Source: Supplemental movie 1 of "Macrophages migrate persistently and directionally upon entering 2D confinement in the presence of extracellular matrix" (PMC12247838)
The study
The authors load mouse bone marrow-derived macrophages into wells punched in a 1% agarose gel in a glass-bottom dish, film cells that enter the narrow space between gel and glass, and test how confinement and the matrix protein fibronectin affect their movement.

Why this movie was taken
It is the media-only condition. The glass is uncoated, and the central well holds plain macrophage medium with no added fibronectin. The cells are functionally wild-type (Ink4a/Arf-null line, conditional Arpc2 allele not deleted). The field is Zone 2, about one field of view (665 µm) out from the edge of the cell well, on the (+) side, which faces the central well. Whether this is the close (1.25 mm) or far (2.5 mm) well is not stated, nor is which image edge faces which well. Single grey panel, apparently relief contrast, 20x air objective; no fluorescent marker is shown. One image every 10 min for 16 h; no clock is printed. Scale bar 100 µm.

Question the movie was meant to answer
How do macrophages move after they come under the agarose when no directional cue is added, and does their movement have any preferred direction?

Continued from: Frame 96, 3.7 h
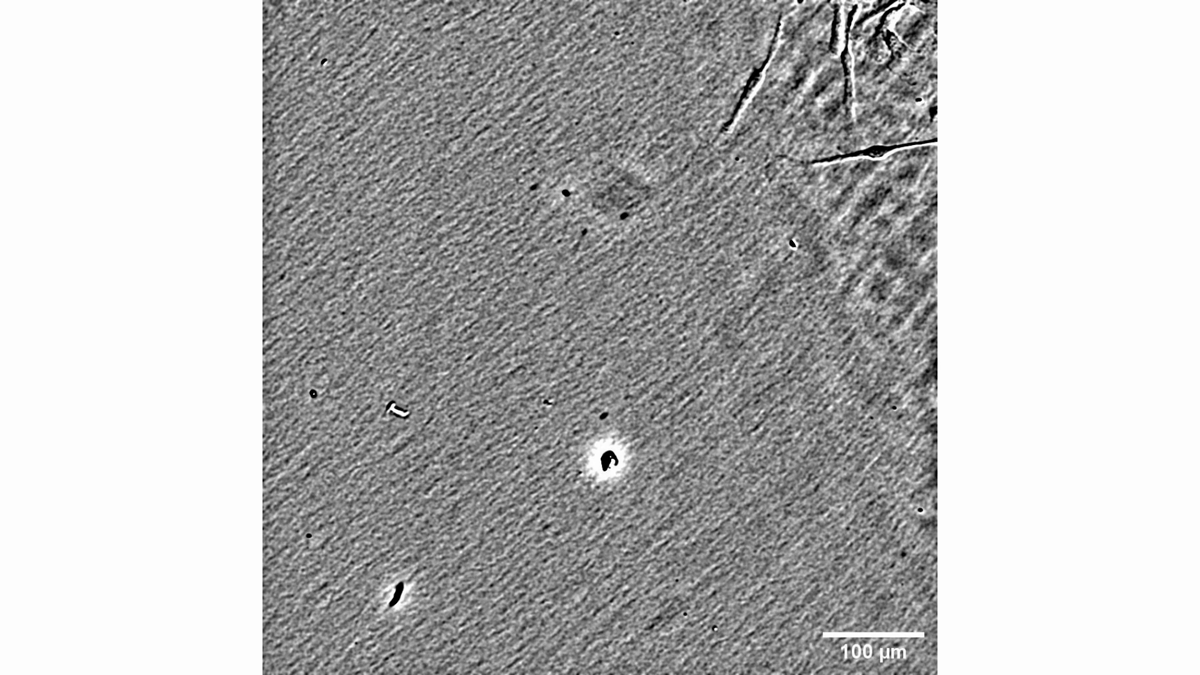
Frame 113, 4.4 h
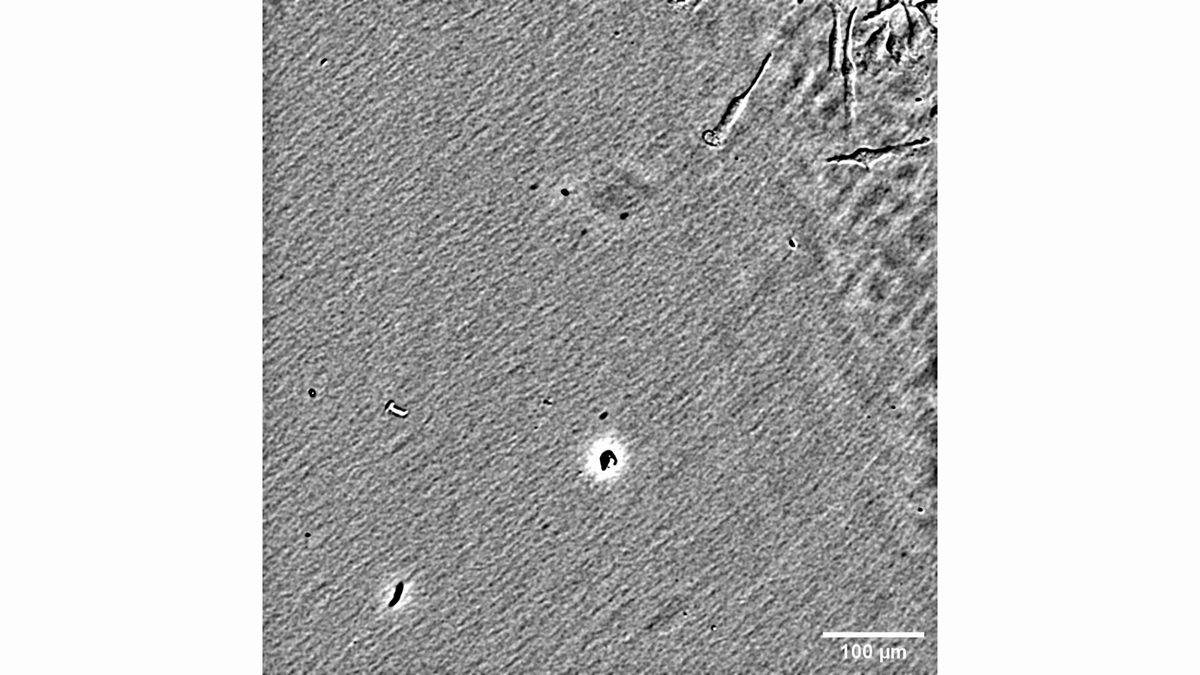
The macrophage from the side border gives up its leading process, so its front was less committed than I suggested. Its thin tip reaches ahead until about 4.0-4.1 h, then retreats roughly 45-50 µm by 4.4 h. The body gains about 20 µm inward, then stalls, while the rear comes into view. A small angular protrusion now leaves the side of the body, perhaps a new Arp2/3-driven front competing with the old one. Weak grip plus myosin contraction could explain the retreat. Contact repulsion is also possible, because the neighbouring process has crept back to within roughly 15-20 µm of the body, but touching is not clear.

The outermost macrophage holds its axis: its rear comes up 35-40 µm while its tip gains only 15-20 µm, so the cell shortens. The ringed tip returns at 4.4 h, consistent with a recurring ruffle.

More slender outlines fan out at the corner, suggesting further arrivals. One reversal shows unstable polarity, not a preferred direction.

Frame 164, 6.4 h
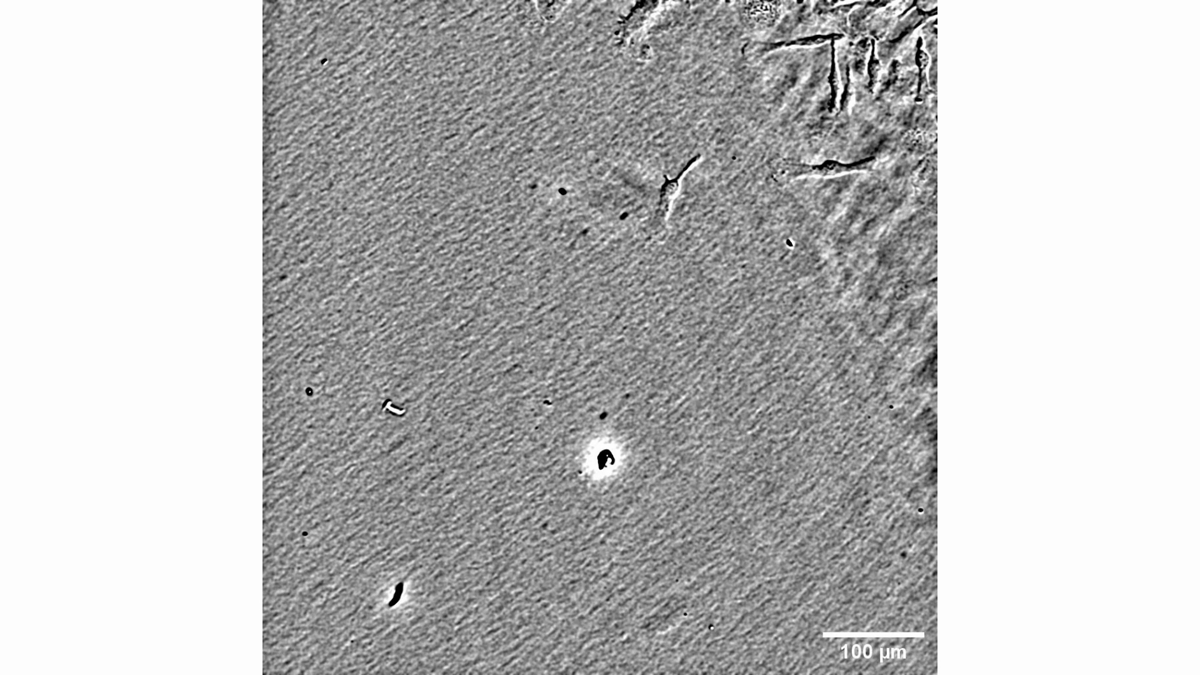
Both leading macrophages cover real ground while their fronts keep being rebuilt. The outermost cell moves in separate steps: it stretches to about 130 µm by 5.1 h, then its rear lets go and snaps forward 50 µm or more by 5.7 h, while the tip slips back slightly. Slow rear detachment followed by myosin contraction would fit. The shortened cell puts out two competing arms, and by 6.4 h one has become the main front, turning its path modestly. Its body has advanced about 100 µm (0.8-0.9 µm/min).

The side-border macrophage regains its original heading: a ringed sideways arm seen at 5.1 h is gone by 5.4 h, and tip and rear both gain about 50 µm.

The paired cells near the corner hardly advance, but from 5.7 h another spindle passes across them, running nearly parallel to the top border; its ruffled front gains roughly 90 µm by 6.4 h. A cell with a broad, ruffled edge also enters farther along that border. Cells thus set out along clearly different axes, though their origin at the border still biases any inward reading.

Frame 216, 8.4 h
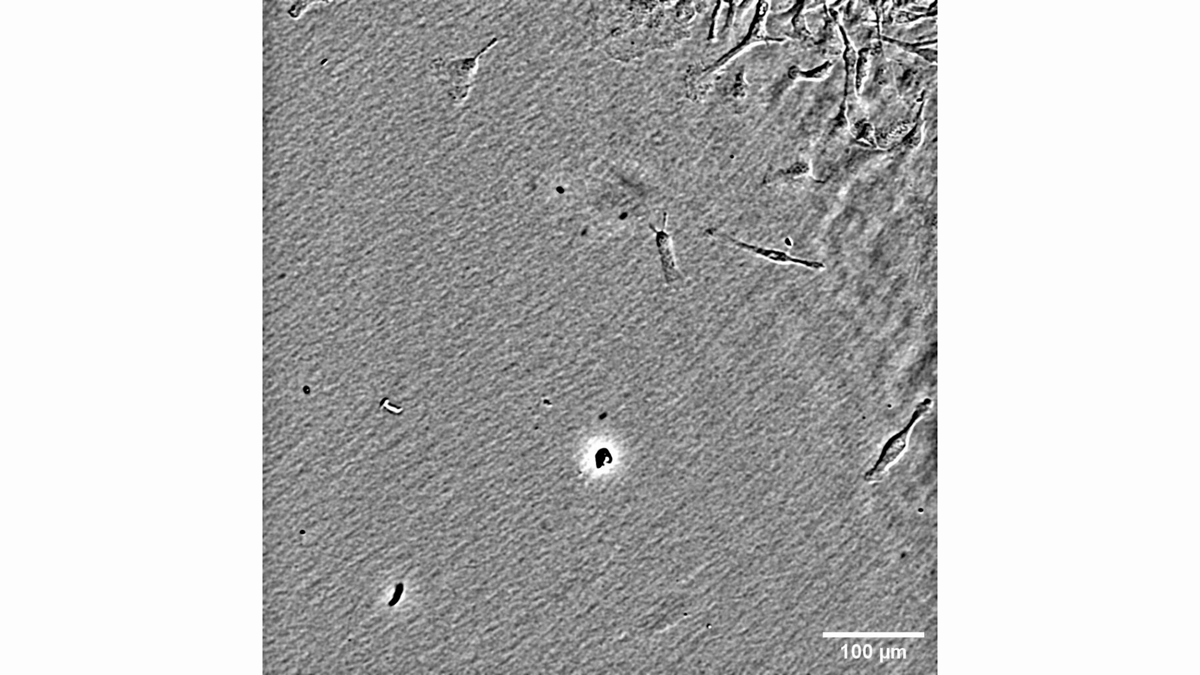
Invasion is broadening, and cells in the same gap now move very differently. A new slender macrophage crosses the side border by 6.7 h and glides about 130 µm on a nearly straight path, at 1.5-1.8 µm/min until about 7.8 h and near 1 µm/min afterwards. Its long axis stays along its path, so its front and rear are probably well coordinated.

The two leaders slow. The outermost gains only 50-60 µm: its long tail retracts by 7.4 h, the body nearly stalls, then a broad, squared lamella opens ahead by 8.1-8.4 h, consistent with Arp2/3-driven spreading. The earlier side-border cell gains about 30 µm by 7.1 h, then mostly ruffles and flattens in place, perhaps for lack of grip.

More cells enter at separate border sites, while the broad, ruffled newcomer leaves view and may have backed out. Cells followed inside keep going inward along differing axes; crowding or undirected spread from a dense source could explain this without any gradient.

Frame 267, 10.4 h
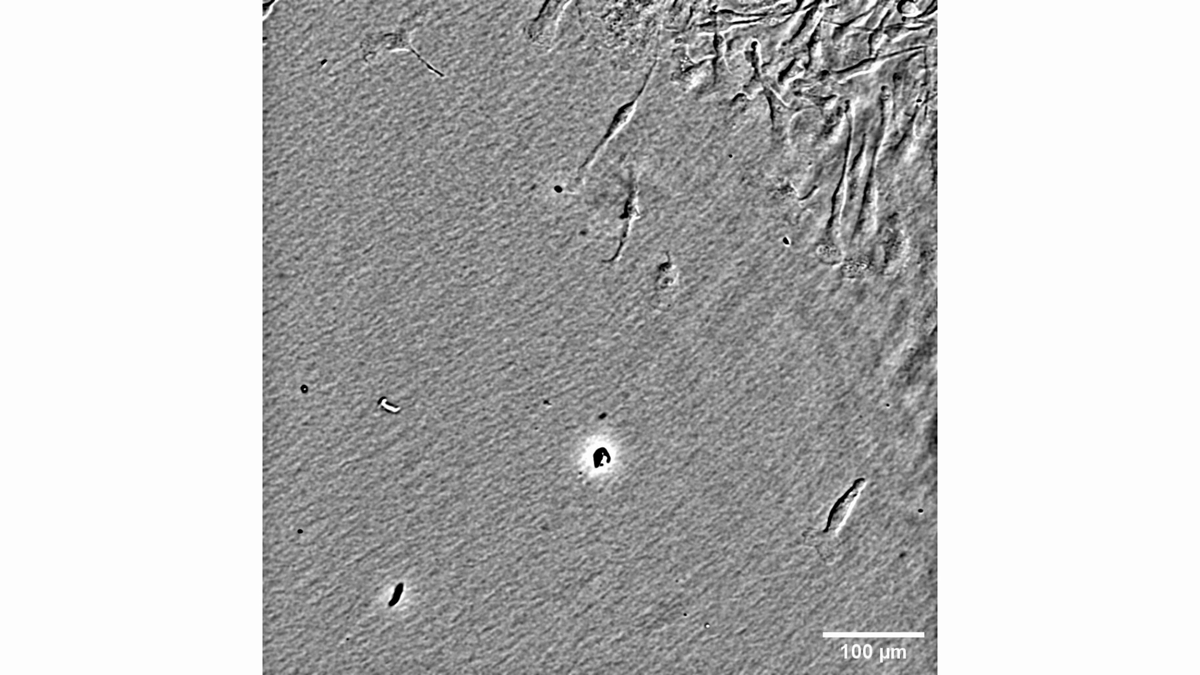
The invasion becomes a dense stream with scouts ahead of it, and those scouts now steer independently. From the corner, slender macrophages push about 120 µm farther in, lying nearly parallel, perhaps because crowded neighbours align one another. Their fronts still probe: one thin process reaches some 60 µm ahead by 9.8 h, then mostly withdraws by 10.1 h. Farther along the top border another spindle enters from about 9 h, its body advancing near 1 µm/min, and by 10.4 h its tip lies close to a fixed dark particle.

The straight glider covers roughly 140 µm, slowing after 9.1 h, then turns sharply at the granular patch, sending arms out nearly at right angles to its old path. Contact might have triggered this, or its polarity simply broke down. The square-fronted leader loses its lamella and shrinks to a compact granular body that stops moving. The lower spindle continues inward at about 0.6 µm/min.

The lone macrophage far along the top border swings round and moves about 65 µm, mainly sideways along the border and away from the crowd, ending some 20 µm nearer the border with its thin tail trailing behind. Lone cells therefore turn without a shared heading, within an overall spread from the dense source.

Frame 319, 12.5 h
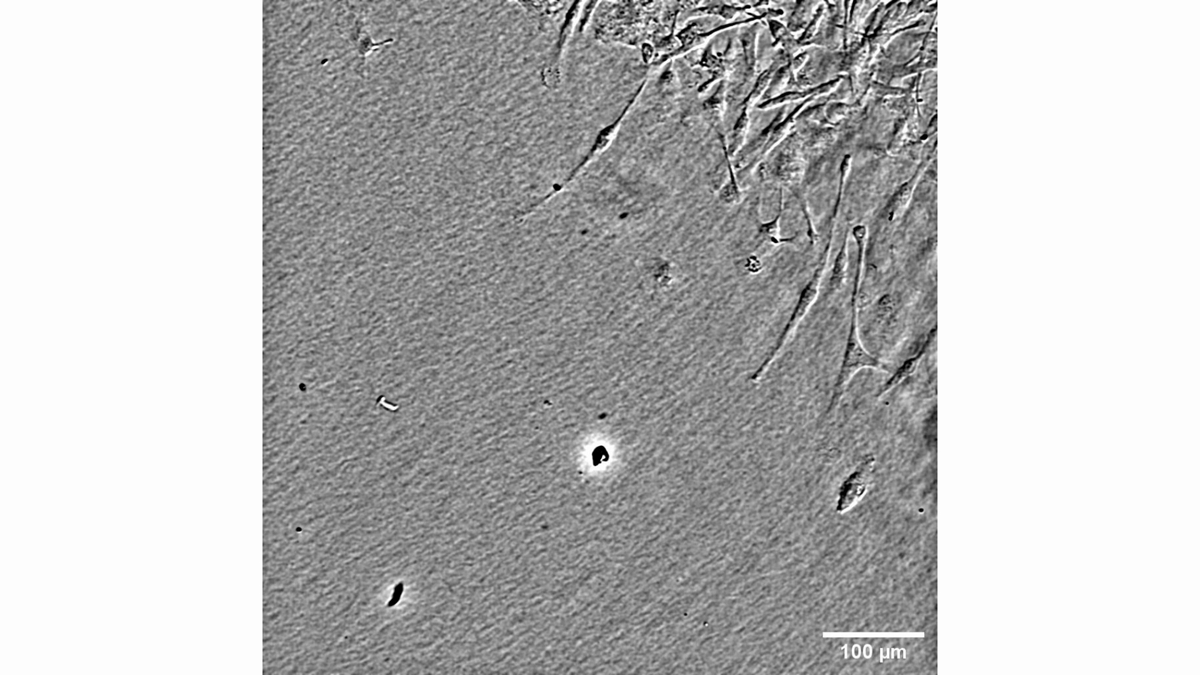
The macrophages advance mainly as part of the dense stream, while a lone scout turns back. The cell that had turned at the granular patch leaves it after 10.8 h and crawls about 100 µm back in an hour, reaching the crowd by 11.8 h. The patch stays behind, so it is not part of that cell. Loss of polarity followed by a reversed front would explain this; attraction to neighbours is a guess.

From the corner, one slender cell's front gains about 140 µm (around 1.1 µm/min), changing from a ruffled fan at 11.1 h to a sharp point. Beside it, another cell's rounded rear comes forward about 115 µm from 11.1 h, fastest at 11.5-11.8 h, probably myosin-driven retraction. Its front then forks, with concave edges suggesting tension between gripped arms.

The spindle near the top extends its tip about 70 µm while its body gains only about 30 µm. A branched cell meets a previously fixed particle, which then shifts, perhaps handled as prey. Advance from the source and reversal coexist, so no shared direction is needed.

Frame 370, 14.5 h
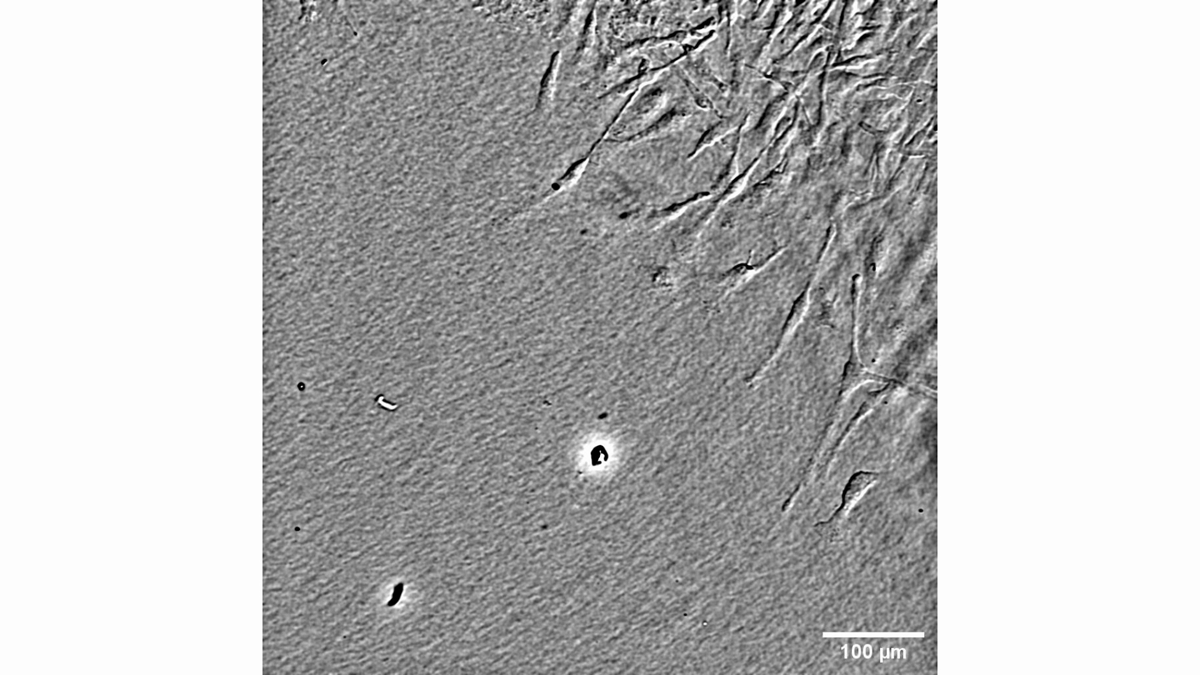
The macrophage stream keeps moving inward as its cells lengthen and shorten out of step. The slender cell in front shows this best: its tip gains only about 5 µm while its rear comes up roughly 70 µm, so myosin contraction is probably taking up the tail behind a stalled front. The forked cell's rear also advances about 45 µm, slowing after 13.1 h, and its sideways arm draws into a taut strand. Beside it, a thin process reaches inward until 14.1 h, then withdraws by about 50 µm.

The branched cell moves about 40-45 µm inward and takes its dark particle along, the particle staying at its body at every step. It is therefore attached or engulfed rather than merely nudged, which would suit phagocytosis.

Nearer the top, a parallel group's front gains about 100 µm from 12.8 h (near 1 µm/min), and the leading spindle's body creeps about 40 µm up behind its long front. The isolated macrophage low on the side reshapes in place, and the one at the far top largely leaves view. Crowded cells thus spread away from the source while sparse ones stall or back out, as outward pressure without a gradient could produce.

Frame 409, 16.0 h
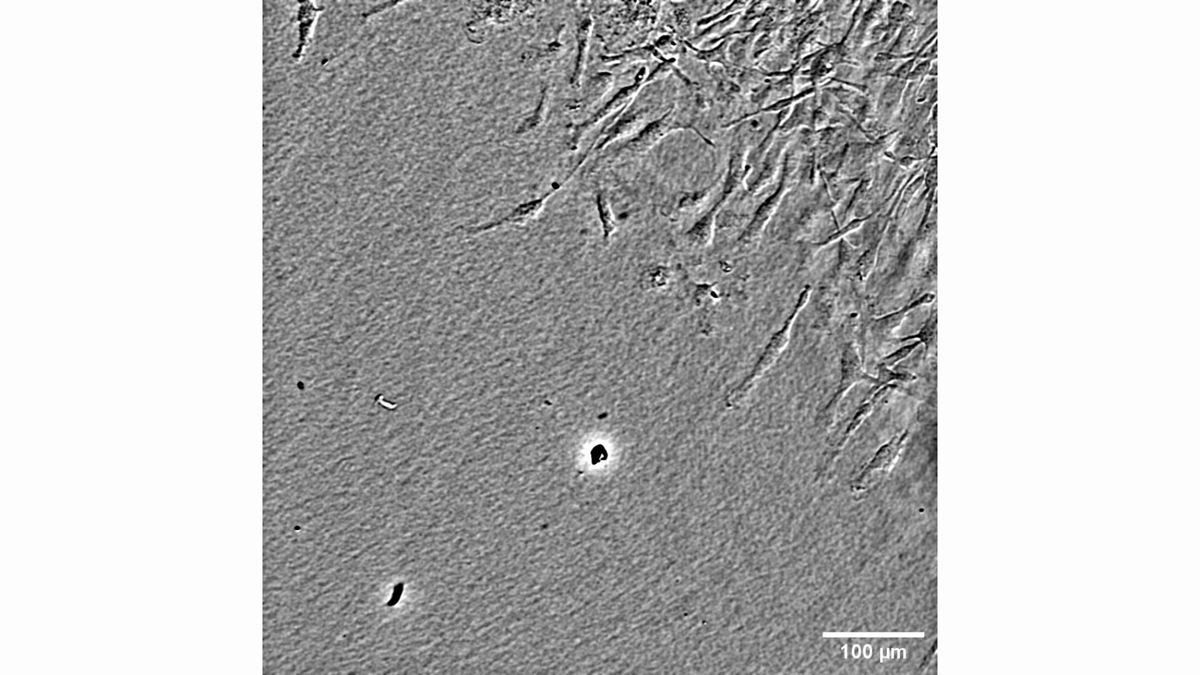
By the end, the macrophages still spread away from the crowd, while those at its margin stop, turn or back up. The slender front cell recovers: its tip gains about 30 µm by 15.5 h, then stalls, while its rear comes up roughly 65 µm overall. Nearer the top, the leading spindle's body advances about 60 µm past a particle that stays put.

Another macrophage draws in its tail and reaches a dark particle by 15.0 h, becomes triangular, then re-elongates nearly at right angles to its old axis, probably by building a new front. The particle-carrying branched cell moves on about 40 µm, but loses its thin tail after 15.1 h and by 15.5 h is a ragged, granular patch, still with its particle. Flattening or deterioration could explain this; the former leader close by has been a similar, motionless granular body throughout. The forked cell's rear comes up some 35 µm and halts by about 15.3 h, while its front and the isolated side macrophage each pull back some 40 µm.

Much of the zone remains empty after 16 h. Outward spread without an added cue is clear, but crowding plus unstable polarity could produce it; a self-made gradient cannot be excluded.

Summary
Macrophages under agarose move by extending a front, probably by Arp2/3-driven actin assembly, and bringing up body and rear, probably by myosin contraction. The zone held no recognisable cell at 0.0 h. Rounded, ruffling fronts pushed in beside the corner by 0.2 h, and one had withdrawn by 0.9 h; whole slender, translocating macrophages were in view by 3.5 h. Their fronts stayed unstable: one process retreated 45-50 µm by 4.4 h, and another cell's rear snapped forward between 5.1 and 5.7 h. By 6.7 h a straight glider had entered, briefly reaching about 1.5 µm/min, while the earlier leaders slowed. By 10.4 h a dense stream of often parallel cells came from the corner, one early leader had shrunk to a motionless granular body, and a lone macrophage far along the top border had turned sideways. The scout that turned at the granular patch headed back to the crowd by 11.8 h. At 16.0 h the crowd had spread across that corner, cells at its margin were stalling, turning or reversing, and much of the zone remained empty.

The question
The movie answers this partly. Without an added cue, macrophages still invade the gap, mostly as elongated cells that crawl in bursts near 1 µm/min and pause, rebuild fronts and sometimes reverse (3.5-12.5 h). As a population they spread away from the crowded corner; comparing 3.5, 8.4 and 16.0 h shows this clearly. Individuals share no fixed axis: one spindle crosses its neighbours by 6.4 h, a lone cell turns sideways by 10.4 h and a scout returns by 11.8 h, which argues against a strong common cue. Entry from a border makes net inward movement inevitable, so density-driven spread would suffice, perhaps with contact inhibition, which is held to disperse macrophages elsewhere (PMC3773336); a self-made gradient is not excluded. Well positions are not marked, and one (+) field cannot test preference for the central well.

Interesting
1. Many cells are spindles rather than broad, lamellar crawlers, and neighbours in the stream lie nearly parallel by 10.4 h. Cells in the study's media-only (−) movie are also spindles, whereas many on 10 µg/mL fibronectin spread broad fans or discs with long thin tails, though spindles occur there too. Weak grip may therefore contribute, and contact could align them; the causes stay unsure. Vary fibronectin coating, gel stiffness and cell density, then measure elongation and local alignment.

2. The first cells enter at the corner that already carries a coarse texture at 0.0 h. The gel-glass gap may differ there and ease entry, or the texture may merely lie near the source. Causation is doubtful, because others later enter elsewhere and cells in the media-only (−) movie enter along a border without such texture. Map gap height with fluorescent dextran before cells arrive.

3. Some macrophages respond to objects. One turns at the granular patch by 10.4 h and another at a dark particle after 15.0 h, while a branched cell dislodges a particle that had been fixed for about 11 h and carries it some 80 µm by 16.0 h. The carrying is clear and suits phagocytosis, though engulfment is not resolved; the turns are few enough to be chance. Scatter inert and opsonised beads, image an actin reporter, and compare uptake and turning with bead-free regions.

